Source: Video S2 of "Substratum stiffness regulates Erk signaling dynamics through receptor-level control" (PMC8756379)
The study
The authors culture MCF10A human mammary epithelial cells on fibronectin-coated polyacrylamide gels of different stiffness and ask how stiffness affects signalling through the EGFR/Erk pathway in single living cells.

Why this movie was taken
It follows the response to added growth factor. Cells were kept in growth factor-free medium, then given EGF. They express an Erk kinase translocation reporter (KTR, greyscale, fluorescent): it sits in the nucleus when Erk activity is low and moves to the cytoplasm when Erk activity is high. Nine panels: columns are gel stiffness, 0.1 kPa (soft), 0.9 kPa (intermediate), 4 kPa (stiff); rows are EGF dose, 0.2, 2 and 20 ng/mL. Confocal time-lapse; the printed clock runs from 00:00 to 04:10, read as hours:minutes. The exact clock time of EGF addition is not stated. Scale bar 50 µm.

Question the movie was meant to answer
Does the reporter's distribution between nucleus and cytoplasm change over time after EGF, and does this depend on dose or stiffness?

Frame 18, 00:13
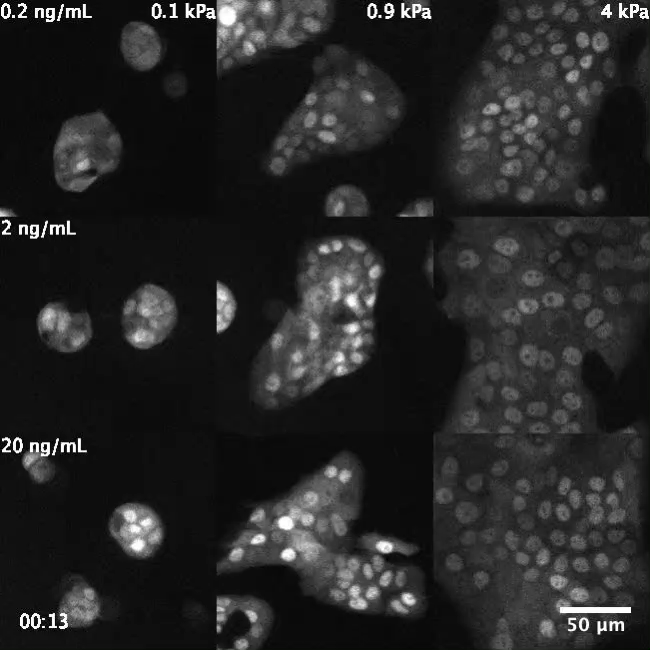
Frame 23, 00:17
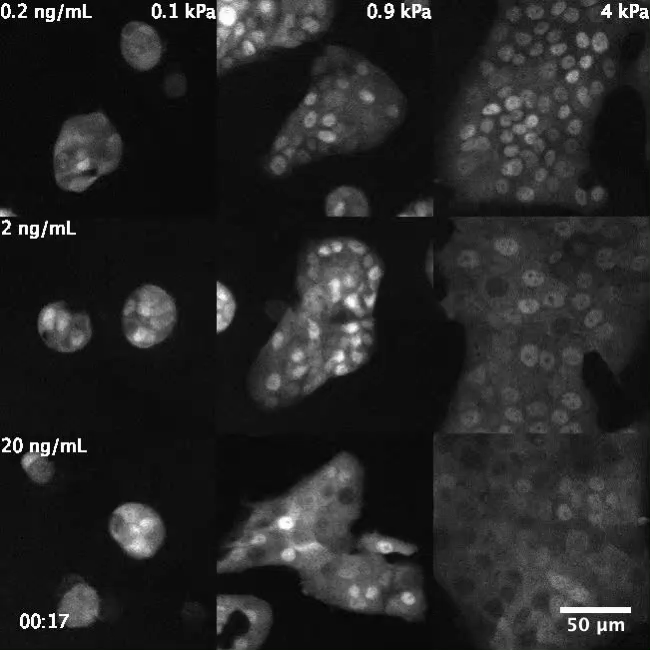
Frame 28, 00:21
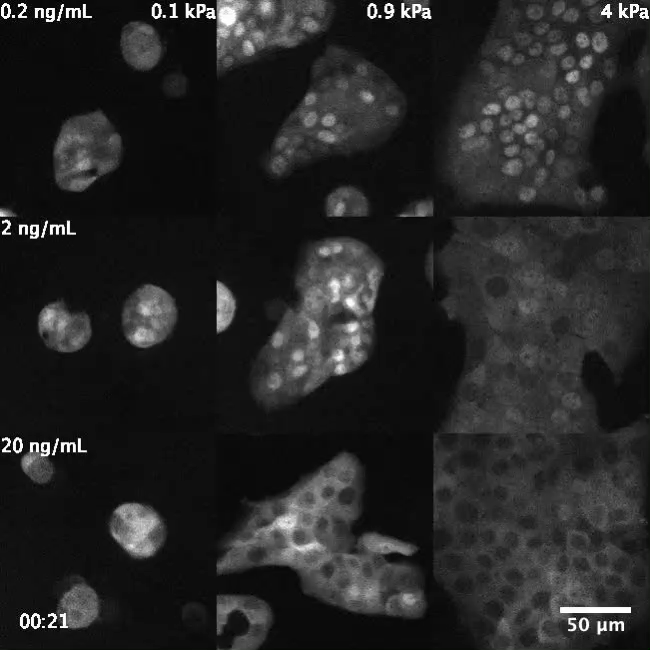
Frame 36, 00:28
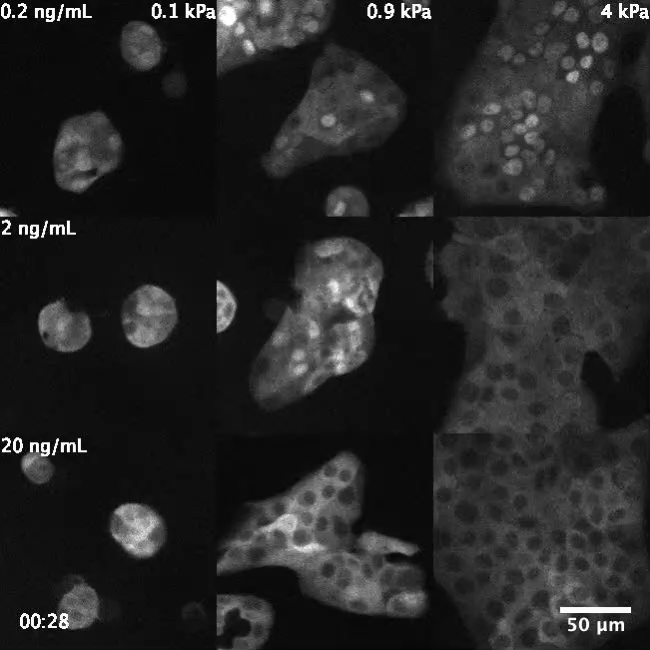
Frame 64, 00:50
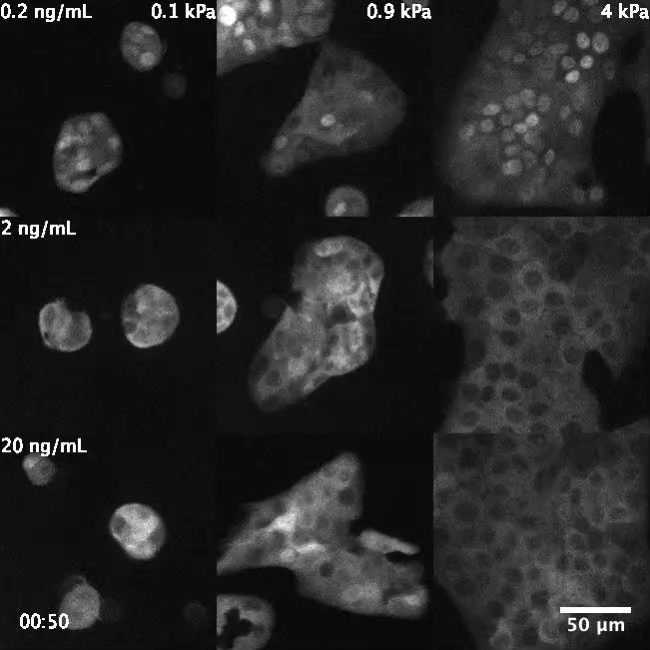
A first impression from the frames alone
Early, transient loss of nuclear KTR at the lowest dose, before the highest dose acts. Frames: both clusters lose nuclear contrast between about 00:05 and 00:13, while 20 ng/mL panels respond from about 00:14; several nuclei re-brighten by 00:50. Known: less ligand should not act sooner if dosing is simultaneous. Inference: earlier dosing of this well, a medium or mechanical disturbance, released EGFR ligand, or an unusually sensitive soft-gel state. A slow focus change is a serious alternative because both clusters change together.

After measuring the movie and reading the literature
One low-dose dish responds early, probably dosed early
In one of nine panels, soft-gel cells given the least EGF (13 of 17 measurable nuclei) switch on Erk about 8 minutes before cells given 100 times more EGF, most simply because that dish was dosed earlier or its clock is offset, though no record of dosing times was found to prove it.

The tests that would settle the cause (logged addition times, mock addition, EGFR inhibitor, z-stacks) cannot be run here. What follows separates what is seen from what is inferred.

Seen. Erk activity drives the reporter out of the nucleus. In the softest-gel, lowest-dose panel, 13 of 17 measurable nuclei show this by 12 min: 4 of 5 in one cluster, 9 of 12 in the other. Three change little and one rises late, at 18-30 min. The median reaches 30% of its rise at 6.9 min (CI 5.6-8.0), peaks at 18 min and is half recovered by about 40 min. The 20 ng/mL panels reach 30% at 15.0-15.7 min, and the other two 0.2 ng/mL panels at about 23 min. This is one dish, so the count of independent early events is one.

It looks like true translocation: nuclei dim while cytoplasm brightens, and cluster totals fall only 3-4%. Edge sharpness dips briefly at 3.2 min before rising, so a small disturbance at the start is not excluded, and no z-stack exists.

Inferred. The simplest cause is EGF given earlier to this dish, or a clip offset on the shared clock (about 75%). In the paper's traces zeroed at 20 ng/mL EGF, soft-gel cells begin within minutes and peak about 15 min later. That puts EGF near 8-10 min in the 20 ng/mL panels and near or before 0-3 min here. The median shows no further step at 15-25 min, when the other 0.2 ng/mL panels rise by about 10%. Refractoriness could hide a step, and the one late nucleus points the other way.

Fig. 2B gives weak support. By eye, about 4-5 of 50 rows in this condition start near 8 min and others at 18-24 min, while the intermediate-gel block is uniform near 21-22 min. Few rows are early, and some are briefer than the movie's response. Gels were in 35 mm dishes, and the passages read give no addition times.

A pulse from handling or released ligand (about 15%) remains open. None of the four other movies contains EGF addition. Their soft clusters show smaller losses, at most 14% and 20% in S1 and S5 against 24% and 45% here. But one small S1 body dips and recovers at its movie's start, and the measure misses much of a known response in 2 of 3 clusters, so this control is weak.

A more sensitive soft-gel state fits poorly: the soft 2 ng/mL panel is later (25.3 min), and low EGF delays Erk in HeLa. Another panel, 2 ng/mL on stiff gel, also drifts early. The lesson is practical: do not compare onset times between these panels.

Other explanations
Handling or released EGFR ligand before EGF (about 15%). For: brief edge-sharpness dip at 3.2 min, one late-rising nucleus, one weak start-of-movie dip in S1. Against: no positional jump; no second step in the median. Not excluded; untested.
Unusually sensitive soft-gel state (about 4%). Against: the other two 0.2 ng/mL panels are later (22.8 and 22.9 min); the 2 ng/mL soft panel is later too (25.3 min, n=13); low EGF delays peaks in HeLa (PMC12706509); the paper reports less EGF binding and EGFR activation on soft gels.
Slow focus change (about 4%). For: both clusters together, edge dip at 3.2 min. Against: nuclei down while cytoplasm up, totals within 3-4%, recovery. No z-stack exists to close this.
Spontaneous Erk pulse (about 2%). Against: both clusters at once.

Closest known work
PMC8756379 (source; opened): same experiment; the transient, adapting soft-gel response is reported and a few early rows are plotted without comment. What is left: the measured early onset in one panel and the warning that panel onsets are staggered.
PMC12706509 (opened in passages): nearest outside paper; HeLa, FRET and ERK-KTR probes; low EGF gives delayed peaks, and KTR gain drops below 0.4 ng/mL. Same: live Erk timing at low EGF. Differs: it shows the opposite of a low dose acting sooner; HeLa, no soft gels described in what I read.
PMC10530101 (search entry only, not opened): mechanical activation of EGFR-ERK via Piezo1; a lead for the handling rival.
Nothing biological is left as new.

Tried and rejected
Stage shift and spliced frames: not the cause. Bleaching: rejected by recovery. Focus: disfavoured, not closed. Whole-mask contrast: agrees in timing, but mixes cells, and is weak as a negative control. One run failed on a library argument. An addition jolt to time EGF: none found in common across panels. A second EGF response: none in the median, but one nucleus of 17 rises at 18-30 min. Searches for sham-addition or medium-disturbance Erk pulses in MCF10A: no direct match.

